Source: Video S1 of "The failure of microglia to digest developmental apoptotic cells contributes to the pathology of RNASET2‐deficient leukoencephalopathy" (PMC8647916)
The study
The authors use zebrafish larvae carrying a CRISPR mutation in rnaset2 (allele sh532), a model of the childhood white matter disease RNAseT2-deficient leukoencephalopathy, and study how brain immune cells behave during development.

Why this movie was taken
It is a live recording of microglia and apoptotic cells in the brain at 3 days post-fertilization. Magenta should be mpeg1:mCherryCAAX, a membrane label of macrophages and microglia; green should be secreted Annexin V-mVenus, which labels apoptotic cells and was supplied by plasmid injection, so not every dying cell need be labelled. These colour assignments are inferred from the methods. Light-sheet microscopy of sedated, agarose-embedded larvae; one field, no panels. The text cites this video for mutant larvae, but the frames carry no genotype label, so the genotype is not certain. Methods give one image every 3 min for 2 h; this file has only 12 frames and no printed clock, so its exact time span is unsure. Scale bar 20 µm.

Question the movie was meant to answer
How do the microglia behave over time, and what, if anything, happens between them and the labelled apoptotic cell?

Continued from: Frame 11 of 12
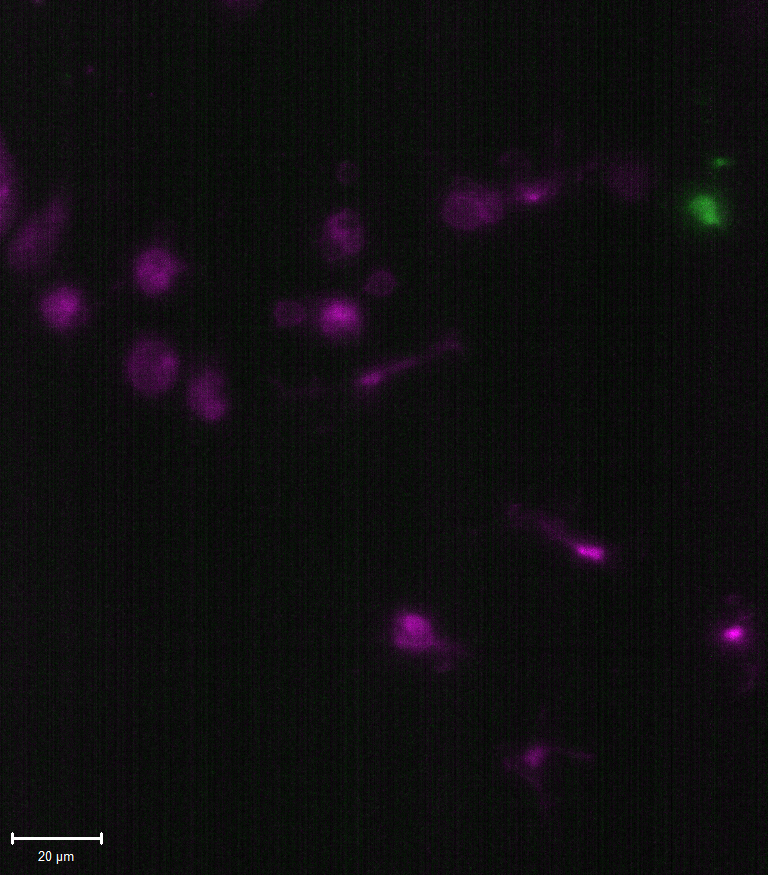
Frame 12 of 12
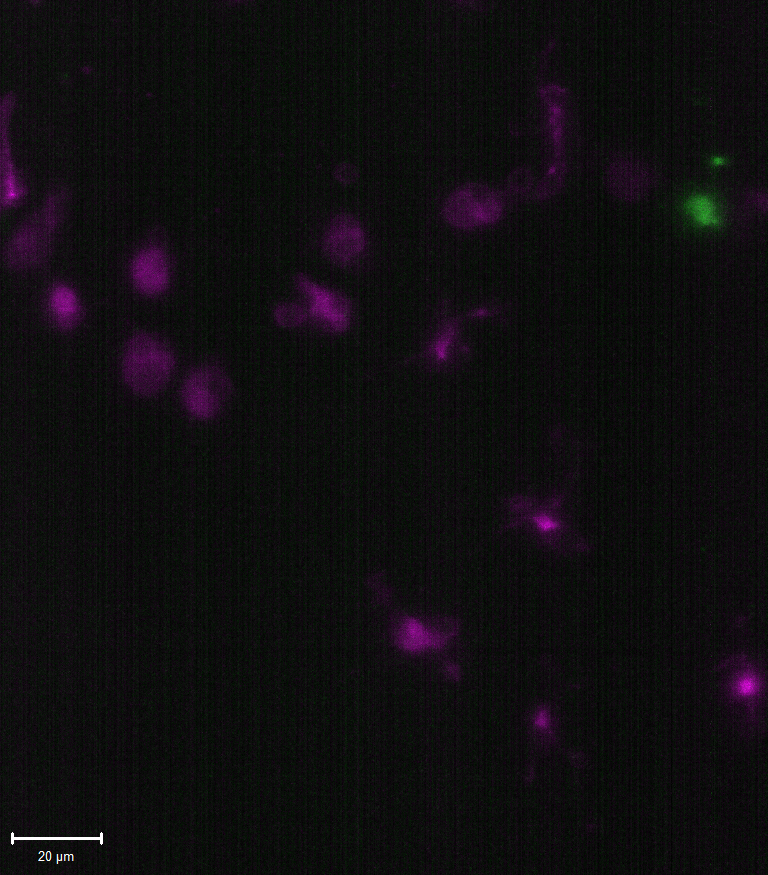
The branched microglia are still patrolling. The stretched mid-field cell below the pair has carried its body about 16 µm along its leading process and split its front into branches. The bright cell between it and the edge has slid a further 12 µm along the tapering process that it was already following, then regrown processes, so a single protrusion can guide a cell over successive steps. The lower microglia has also re-extended a process after rounding.

The first corpse's neighbour has turned sharply, lengthening sideways into a strand over 20 µm long. The dim round body has stayed where it was with no visible strand to it, which supports a separate cell.

The pair's lower cell has stretched and lost its newest sphere while the older one persists, so some such structures are transient.

Faint membrane appears beyond the first corpse, perhaps another microglia approaching, but Annexin V stays bright and the corpse remains uneaten. Overall, only the second labelled corpse was probably engulfed, while the rounded group stayed nearly stationary; without a control, neither establishes a mutant effect.

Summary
Microglia clear the developing brain by extending processes, moving toward dying cells and wrapping them in membrane. Times are given as frames: 12 frames span about 33 min at 3-min intervals, or up to 2 h if frames were skipped. In frames 1-3, branched mpeg1-labelled microglia surveyed and relocated, while a group of rounded cells stayed nearly fixed. A faint second Annexin V-marked corpse was present from frame 1 and brightened as the mid-field microglia approached. By frame 4 this cell had reached it and ringed it with membrane, and in frame 5 its body enclosed it. The Annexin V signal then fell stepwise, by about 60% in frame 5 and to a sixth of its peak in frame 7, with a trace left inside the cell until frame 10. The microglia rounded (frame 7), stretched (frames 8-9), reversed its direction (frame 10) and migrated on (frames 11-12). Another microglia formed a ring around unlabelled contents (frames 8-9), then rounded (frame 11) and re-extended a process (frame 12). The first corpse stayed bright and uneaten throughout, although a microglia came beside it by frame 4 and left by frames 9-10. Most rounded cells shifted only about as far as this corpse, so tissue drift may explain much of their movement.

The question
The movie answers this partly. Branched microglia move, probe and change shape, while most rounded cells stay put, although one stretched reversibly (frame 4). For the bright corpse, the answer is approach without visible engulfment: a microglia was adjacent in frames 4-7 and departing in frames 9-10, and the corpse remained in frame 12. The second corpse was probably engulfed: contact, a membrane ring, enclosure and signal loss followed in order, and the remnant stayed within the cell. A small fragment elsewhere brightened and dimmed slightly around frame 4, so focus explains part of the signal change but not the continued loss afterwards; overlap in depth is not fully excluded, and digestion is not shown. With no genotype label or control, the movie cannot show whether loss of RNAseT2 caused either outcome.

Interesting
1. Microglia treated two labelled corpses differently. The first may lack an additional eat-me cue, be at another stage, or lie at another depth; about 40% of phagocytic cups are aborted in other zebrafish larvae at this age (PMC9674339), so a failed encounter need not mean a defect. Confidence in the contrast is moderate, in its cause low. Tracking many corpses in 3D with a membrane-integrity dye, while blocking phosphatidylserine receptors, would test this.

2. The mid-field microglia rounded after probable uptake, then migrated again within a few frames. In another zebrafish lysosomal mutant, macrophages stayed vacuolated and immobile after a few meals, whereas normal ones slowed only for a time (PMC4819607). The persistently round cells here may likewise be stalled by undigested cargo. The sequence is fairly clear in this one cell; the stalling idea is a guess. Acidification and lysosome reporters, with repeated tracking in mutants and siblings, would test it.

3. Pale-centred spheres repeatedly appeared beside microglia; some vanished, and one by the pair's lower cell persisted from about frame 6 to 12. They could be phagocytic cups, remote phagosomes or blebs. Confidence is moderate that they are membrane-bound, low about function. Faster 3D imaging with actin, phosphoinositide and ubiquitous nuclear markers would distinguish these.

